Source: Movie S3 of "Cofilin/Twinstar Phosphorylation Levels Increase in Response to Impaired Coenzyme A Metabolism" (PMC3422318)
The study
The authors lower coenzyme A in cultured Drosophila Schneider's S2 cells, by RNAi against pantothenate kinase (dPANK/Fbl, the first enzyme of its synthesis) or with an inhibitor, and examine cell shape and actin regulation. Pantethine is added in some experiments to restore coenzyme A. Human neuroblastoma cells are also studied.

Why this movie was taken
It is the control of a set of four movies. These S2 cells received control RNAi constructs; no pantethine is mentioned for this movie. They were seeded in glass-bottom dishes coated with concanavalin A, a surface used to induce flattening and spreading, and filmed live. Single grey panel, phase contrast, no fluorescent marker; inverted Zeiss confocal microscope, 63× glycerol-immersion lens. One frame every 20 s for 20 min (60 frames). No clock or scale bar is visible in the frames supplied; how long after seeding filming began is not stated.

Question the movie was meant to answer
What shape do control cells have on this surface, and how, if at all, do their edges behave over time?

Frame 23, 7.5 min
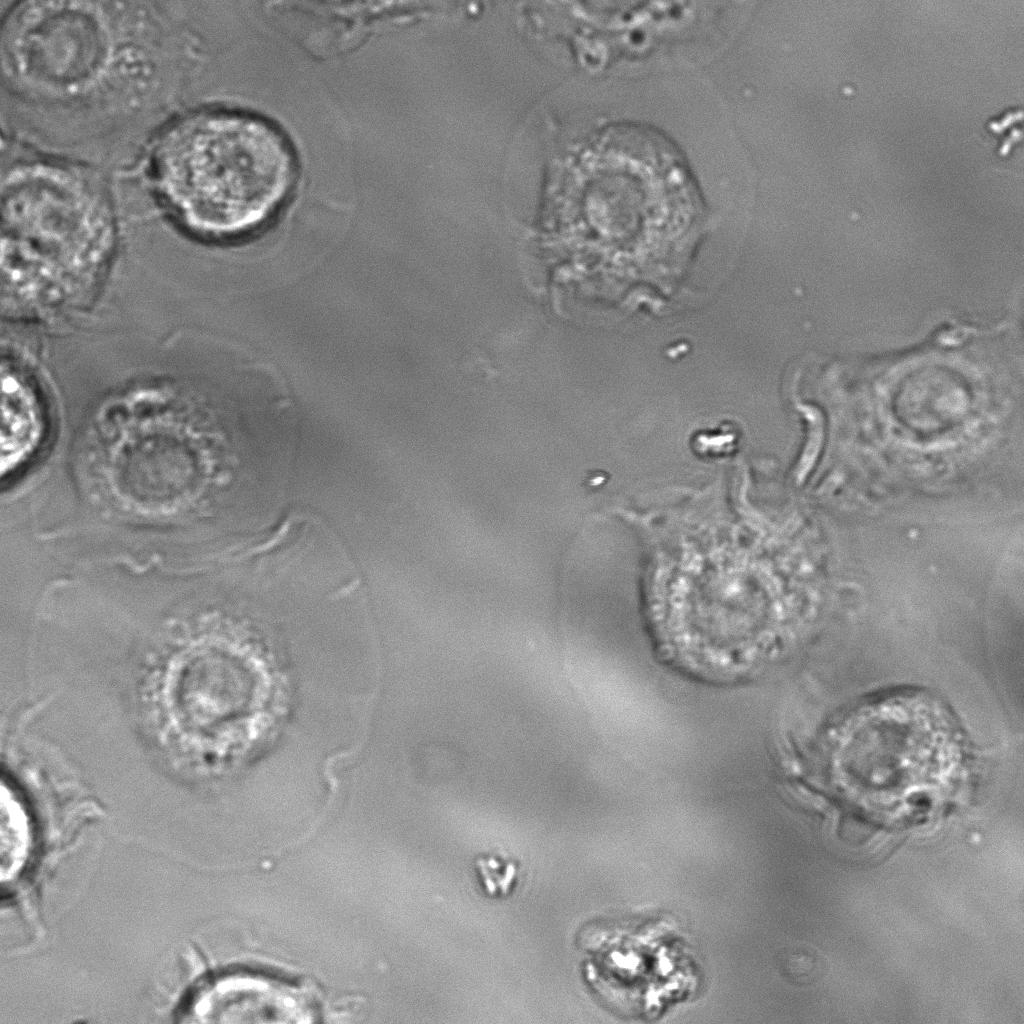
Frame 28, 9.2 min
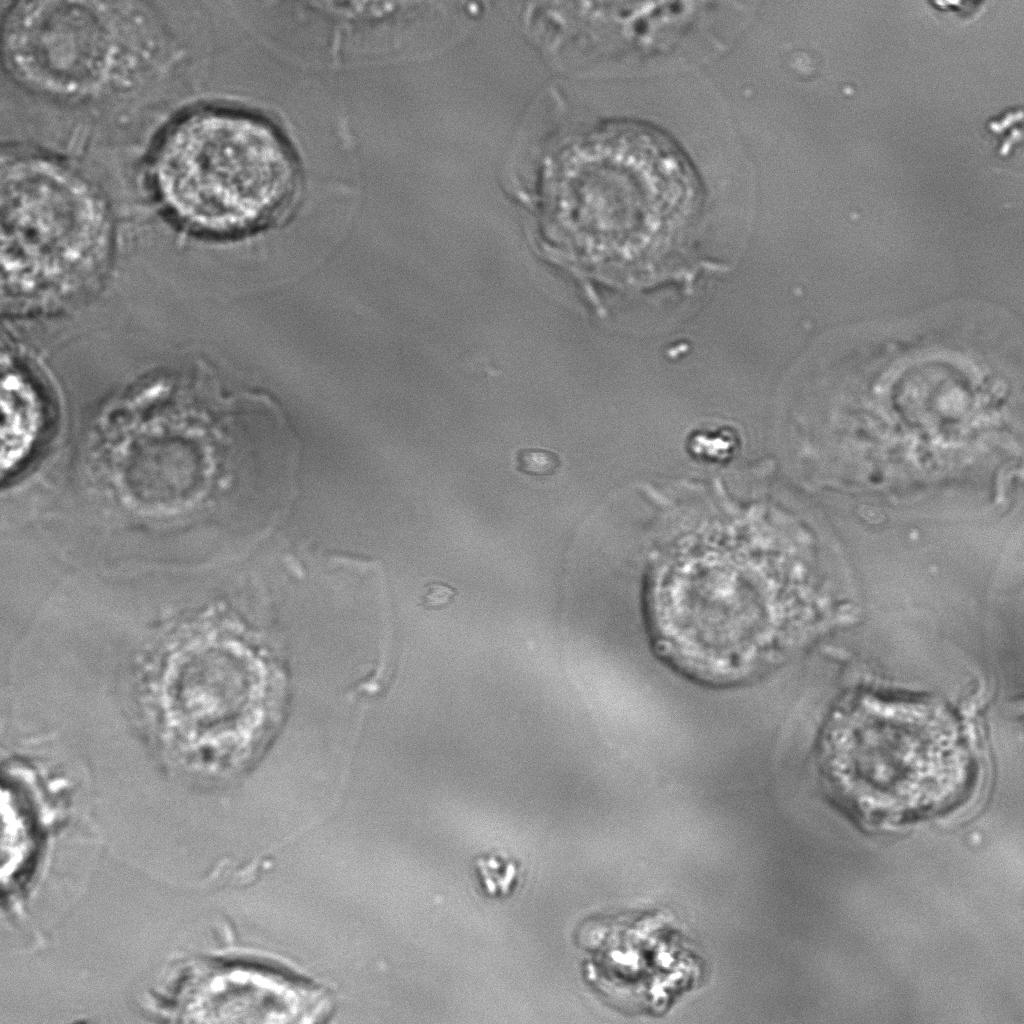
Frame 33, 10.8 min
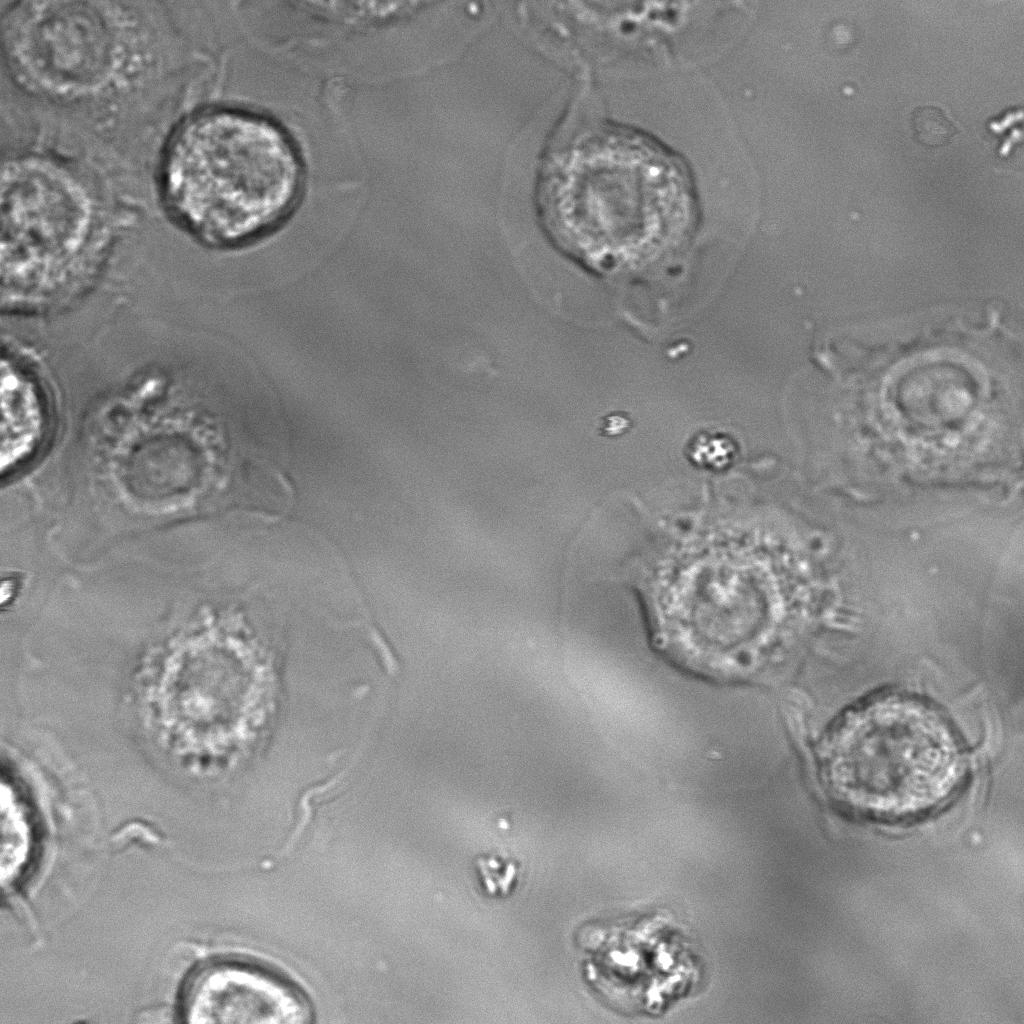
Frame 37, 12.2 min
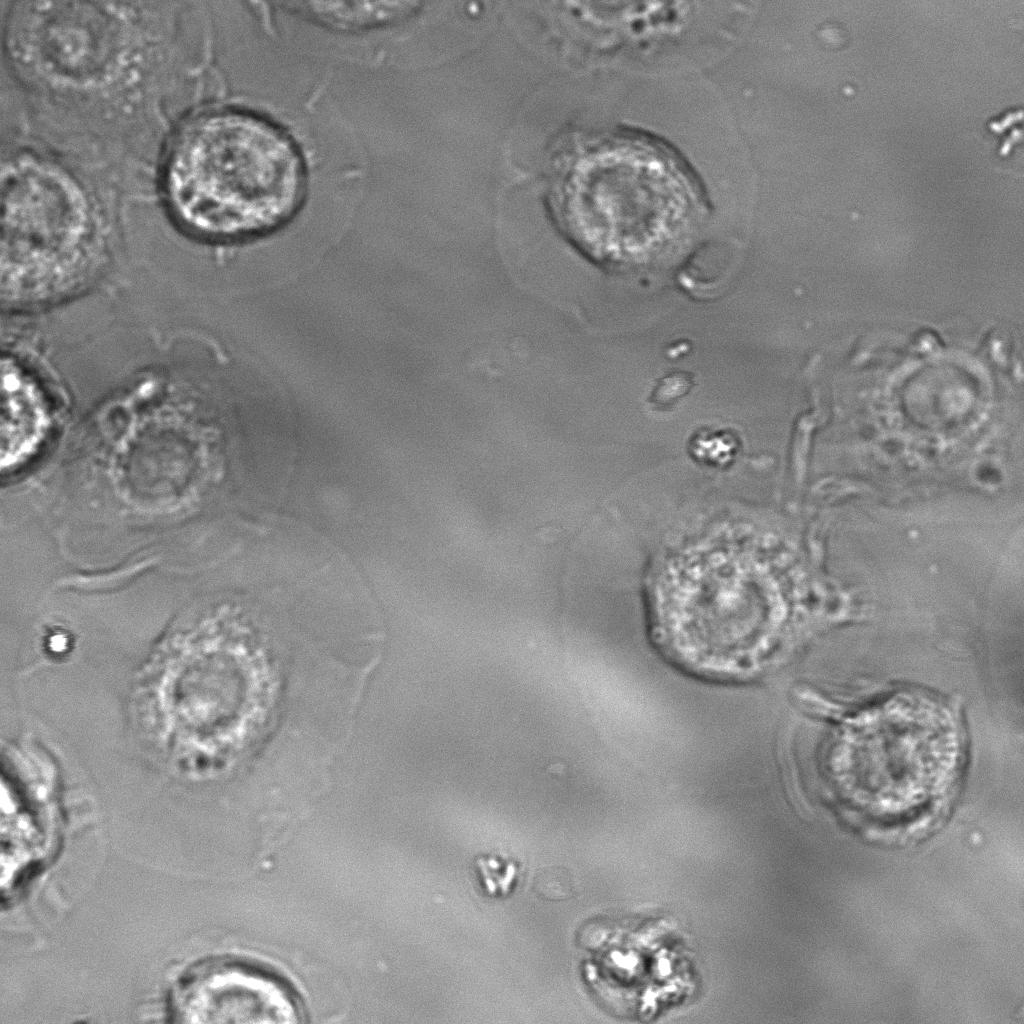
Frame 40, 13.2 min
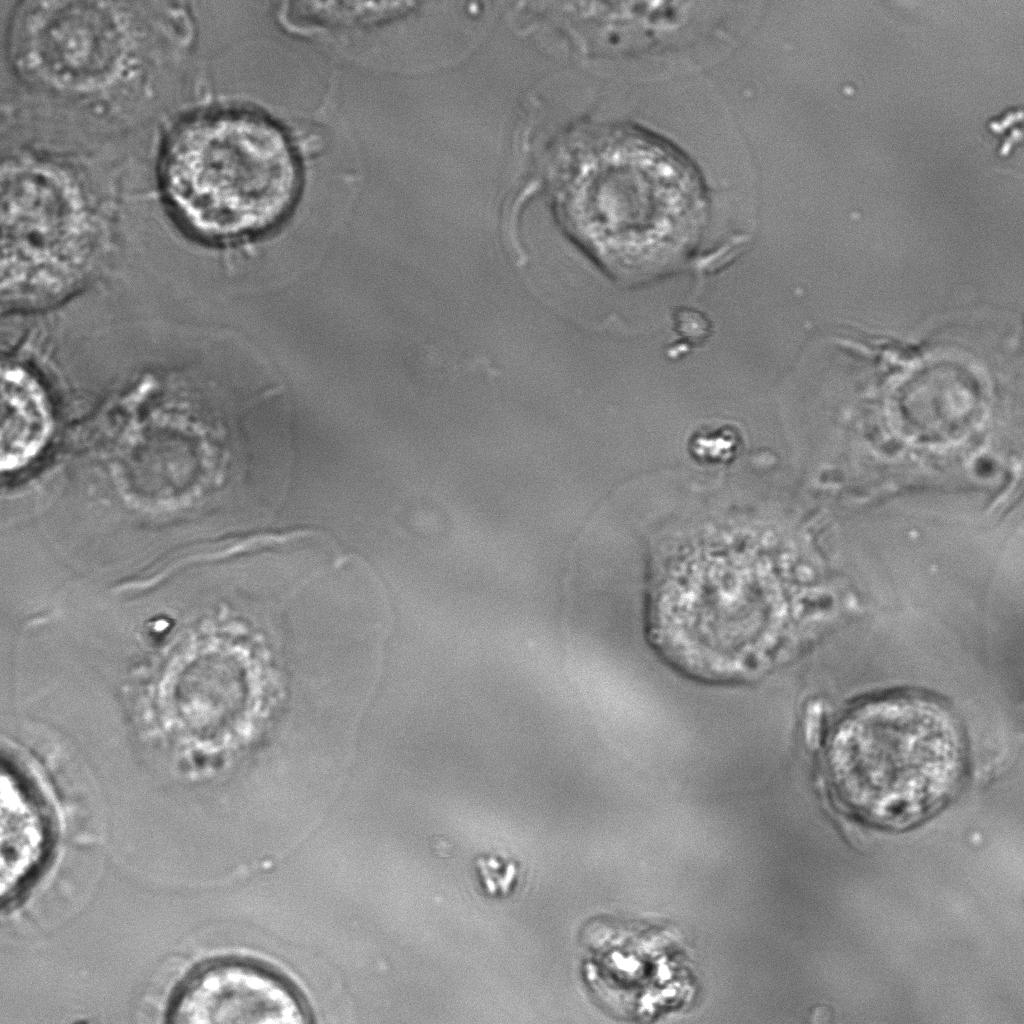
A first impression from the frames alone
One cell sends successive ruffle waves along the same path in the same direction, about five minutes apart. Seen: a fold starts on the upper rim at about 7.5 min, extends toward the open side by 8.5-8.8 min, lies on the flank at 9.5-10.2 min and reaches the lower corner near the disc at 10.8-11.2 min. A second starts at about 13.6 min, is a long ridge at 14.6 min, is on the flank at 15.3 min and ends at the same lower corner at 15.9-18.0 min. A third starts at about 18.6 min and is moving the same way at 20.0 min. A short curl at 11.9-12.5 min on the upper rim appears to abort. Known: lateral actin waves occur in spreading cells and can be modelled as an excitable network. Inference: a fixed initiation site plus a handed or blocked path (neighbours on the other side) acts like a pacemaker. The notes describe these folds singly and do not mention the repeated route. Only two complete passages are seen, and part of the fold also moves inward, so continuity is not perfect.

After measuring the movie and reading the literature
Ruffles twice ran one way round a cell
In one flattened fly cell, both folds that fully crossed its free edge travelled the same way, about six minutes apart, but this is only two crossings in one cell and a neighbouring cell sends folds both ways, so it looks like ordinary sideways ruffling and not a clock or a built-in handedness.

A spread S2 cell on concanavalin A has a thin skirt of lamella, and at times a stretch of it lifts and shows as a bright fold. The question was whether one cell sends such folds repeatedly along one path in one direction.

The tests that would settle why were not run: isolated against touching cells, a longer recording, and labelled actin. What follows is therefore a description of one cell.

Two folds fully crossed its open flank, in frames 27-36 and 44-56, and both ran clockwise, at 6.7 and 6.3 degrees per frame. A third had set off the same way when the movie ended. The frames agree: the fold shortens behind as its tip advances, though part also moves inward. The reader missed an earlier fold that ran clockwise and died at frame 15. Of seven folds named by eye, four moved clockwise, three showed no clear travel, none went back. Drift and repeated frames are excluded.

The timing is loose. The two crossings are 5.7-6.1 minutes apart and the next start follows by about 4.7. Autocorrelation has peaks at 18 and 32 frames, which do not fit one period.

The pacemaker reading is not supported: folds start at different places, the first wave forms from separate pieces, and one fold sits in place and disappears. Built-in handedness is unlikely: the large disc next door sends folds both ways, including a visible anticlockwise run in frames 50-57. That disc is itself in contact with neighbours, which also weakens the idea that contact sets direction. Two matching crossings happen by chance half the time, and four matching folds have probability 0.125 before allowing for the choice of cell. Chance is my leading answer; contact geometry is second and untested.

Elsewhere, one cell in the pantethine-rescued movie shows a clear sideways fold. No second cell with a repeated one-way route was established in eight cells measured, but the index was also null on this cell's whole rim, and several cells leaned the other way.

The paper's Fig 1J plots recurrent ruffles in a radial kymograph of what looks like another cell in this movie; the passages read do not describe sideways travel. The nearest paper opened, PMC4289068, documents lateral, repeating and orbiting ruffles with a six-minute mean period in disc-shaped fibroblasts. What is left is an S2 example of a known kind.

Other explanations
1) Chance. For: two full crossings match by chance half the time; four same-way folds have two-sided sign probability 0.125, uncorrected for choosing this cell. Against: no opposite crossing seen. About 0.5.

2) Contact geometry: see above. About 0.3, untested.

3) Fixed-site pacemaker. For: repeated starts on the upper rim; signal at 75 deg recurs at about 5.4, 6.8 and 4.7 min; folds at the upper-left contact at f3-4, f16-18 and f30-31. Against: starts spread over about 50-110 deg, wave A forms from separate pieces at f21-24, the f16-18 and f30-31 folds do not visibly become waves, f34-38 stays put, and the autocorrelation peaks (18 and 32 frames) do not fit one period. About 0.12.

4) Intrinsic chirality. Against: both directions in the disc and, read by eye from its kymograph only, in the top cell. About 0.05.

5) Neighbour's folds mistaken for this cell's: possible at the lower corner (f57-59) and upper left; not on the flank, where folds lie on this cell's own free edge. About 0.03 for the two crossings.

6) Drift, focus, repeated frames: drift and repeats excluded.

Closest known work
PMC4289068 (opened, keyword passages): circular dorsal ruffles on disc-shaped fibroblasts. Same: lateral travel between nucleus and edge on circular kymographs; repeated waves with mean period 6 min at one position; one ruffle circles a nucleus almost twice. Differs: fibroblasts, faster (0.10 to 0.21 um/s), pulses usually split and leave both ways. Left as new: only an S2 example with two same-way crossings; contact-set direction is a guess.
Abstracts only, not opened: PMC5481797 and PMC3080874 (models of propagating ruffle waves); PMC3305346 (shape waves along Dictyostelium edges).
From memory only: lateral membrane waves in spreading fly and mouse cells (Dobereiner and colleagues, about 2006); searches did not return it. If it covers fly cells as I recall, little remains new.

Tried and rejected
Whole-rim direction index, 12 cells in three movies: the target is null (0.004, sd 0.058) although its waves are plain by eye, so nulls elsewhere (disc -0.041 sd 0.066) mean little. Anticlockwise leanings were top cell 0.061/0.103 (sd 0.057/0.068), centre cell 0.066/0.084 (sd 0.04), 4d 0.066/0.128 (sd 0.046/0.070) and 2c 0.093/0.087 (sd 0.039/0.029). By eye, 4d reflects moving debris and 2c slow tracks; the others were not resolved. None leans significantly clockwise like the target's flank.
Single ignition point on the rim: rejected.
Lower-left rim of the target kymograph has tracks in both directions (210-300 deg); it overlaps the disc and I could not assign them to either cell.
Thin radial spikes on the flank drift anticlockwise (about 3 to 30 deg, f1-10); not pursued.

